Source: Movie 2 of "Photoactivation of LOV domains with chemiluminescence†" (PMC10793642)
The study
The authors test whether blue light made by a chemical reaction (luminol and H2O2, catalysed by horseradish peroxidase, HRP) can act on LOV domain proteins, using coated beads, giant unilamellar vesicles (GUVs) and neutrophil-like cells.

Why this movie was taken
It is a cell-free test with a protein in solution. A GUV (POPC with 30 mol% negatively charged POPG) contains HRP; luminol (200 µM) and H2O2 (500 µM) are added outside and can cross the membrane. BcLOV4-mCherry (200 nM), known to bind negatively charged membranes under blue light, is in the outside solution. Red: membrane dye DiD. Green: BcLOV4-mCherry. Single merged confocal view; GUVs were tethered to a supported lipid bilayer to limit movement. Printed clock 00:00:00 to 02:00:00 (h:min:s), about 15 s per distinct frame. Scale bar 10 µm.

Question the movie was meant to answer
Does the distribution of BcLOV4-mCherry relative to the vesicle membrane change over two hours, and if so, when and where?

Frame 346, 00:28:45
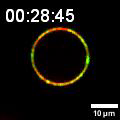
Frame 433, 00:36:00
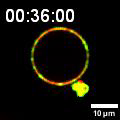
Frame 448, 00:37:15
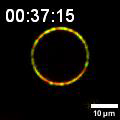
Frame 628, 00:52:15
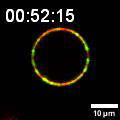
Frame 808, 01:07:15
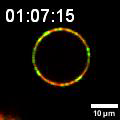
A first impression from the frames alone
BcLOV4 coat stays patchy for 90 min without coarsening, yet its pattern is renewed within 15 s. Seen: about eleven protein-rich spots line the outline at any time from about 30 min to 2 h, with unrelated positions in successive views and no trend to fewer, larger spots. Established: POPC/POPG should be one fluid phase; single proteins should smooth a 2 µm patch within seconds; BcLOV4 is reported to cluster in cells when lit. Inference: a steady state in which clusters form and dissolve, or exchange with solution, would hold their size; repulsion between charged clusters or lipid-mediated limits on size are other options. Continuous light cycling of the LOV domain could itself limit cluster lifetime. The companion vesicle movie is described in the notes as about three times more even, which argues against pure camera noise.

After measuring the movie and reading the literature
Patchy light-recruited protein coat grows patchier with time
In the one vesicle filmed, a light-sensitive protein forms a spotted coat whose pattern is almost wholly rearranged within 15 seconds, but its unevenness rises over two hours instead of staying constant as first read; the cause is untested.

The deciding tests could not be run: raw channels at known gain, faster imaging, and a second BcLOV4 movie. What follows rests on one vesicle.

BcLOV4-mCherry forms a spotted coat. Patch contrast is 0.37-0.46, against 0.14 for Nano-mOrange, and frames 15 s apart are nearly uncorrelated, even allowing rotation. A small remainder persists (lag-1 up to 0.07 after 30 min) and some large spots drift over several frames.

The claims of fixed patch size and no coarsening do not hold. Tangential correlation length is nearly the same in both vesicle movies and close to the ring width, so patches are blurred points, not resolved 2 µm domains. A random pattern with that blur gives the same number of peaks.

Variance is more informative. For events of constant brightness, including photons at fixed gain, variance over mean should stay level. It rises from about 33 at 15-20 min to 85 at 110-120 min, though the mean peaks at 30-40 min and then drops. Nano-mOrange stays at 5-6 after 40 min, but starts higher, so the measure is unreliable at low signal. Without robust statistics the rise is smaller, 52 to 81. At least part of the graininess is thus not constant photon noise, provided gain, display and focus were fixed. I favour sub-resolution clusters that grow or become more dominant; this is inferred.

Renewal in 15 s needs no special chemistry. A cluster diffusing at 0.1-1 µm²/s moves 2-5 µm, or leaves the slice (inference). Dissolution or light cycling is possible but unnecessary; faint patchy rings also appear without H2O2 and in the dark after blue light.

The main rival is smoothed photon noise. A simulation reproduces spot size, radial coherence, count and loss of memory. The smoother companion is a weak control, since mCherry was collected at 560-600 nm, where it is dim. Only the rise in variance per mean, and less strongly the skew, speak against it.

The paper shows the spots in Fig. 5b, S15, S18 and S19 without discussing them in the passages read; it plots total signal. It calls BcLOV4 self-aggregating under blue light. A cell study reports BcLOV4 hot spots and proposes aggregation on the membrane. What is left as new is rising contrast on a purified lipid vesicle, a modest extension seen once. The steady-state, light-cycled, size-limited cluster proposed by the first reader is not supported.

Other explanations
(1) Mainly photon noise smoothed by processing, about 30%. For: a simulated sharp ring with smoothed Poisson counts matches autocorrelation (4.3 px), radial coherence (0.72), centroid jitter (0.17-0.19 px), spot count and near-zero lag-1. mCherry collected at 560-600 nm (Methods) is much dimmer than mOrange (established spectra), so the smoother companion movie does not exclude noise. S17 looks smooth when bright and dotted when dim, as noise would. Against: variance per mean more than doubles; almost no off-ring single events after 50 min, though background subtraction or display floor could hide them. Unsmoothed pixel noise is excluded (1.8 px, coherence 0.09). (2) Clusters dissolving and re-forming, or limited by LOV photocycling, about 5%: not needed for renewal, not excluded. Patchy rings also appear without H2O2 (S16), after blue light is off (S17) and at 0 min (S18); scanner light or residual bound protein is possible. (3) Charge- or lipid-limited cluster size, about 3%: no resolved size to explain. (4) Compression artefact alone, about 2%: explains much of the red residual (simulated red CV 0.12-0.15 at quality 50-75 with nearly noise-free red), not green CV 0.4-0.5; patches appear in published stills.

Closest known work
PMC9308134 (opened at passages) is nearest: BcLOV4 in cells forms punctate membrane 'hot spots' that 'likely form by de novo aggregation on the membrane'. Same: BcLOV4 membrane puncta after recruitment. Different: living cells, not a purified lipid vesicle. Left as new, in one vesicle: contrast that keeps rising after total signal has peaked. PMC10793642, the source (opened): images the patches without discussing them in the passages read. PMC10267887 (abstract only): counts oligomers of another membrane protein on GUVs. Dedicated BcLOV4 clustering studies are known to me from memory; two searches did not return them, so they were not tested.

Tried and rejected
Rigid rotation of a fixed pattern (best-rotation equals null). Unsmoothed shot noise. Red channel as noise control: its residual is largely compression and cross-talk from green; red is also saturated in 11-26% of top and bottom ring pixels. Spot counting as a test of coarsening: uninformative. Off-ring single events as a noise gauge: almost absent after 50 min, but the background may have been removed. Non-robust variance over mean rises less, 52 to 81, because early frames contain adherent bodies. Robust lag-free analysis replaced it.

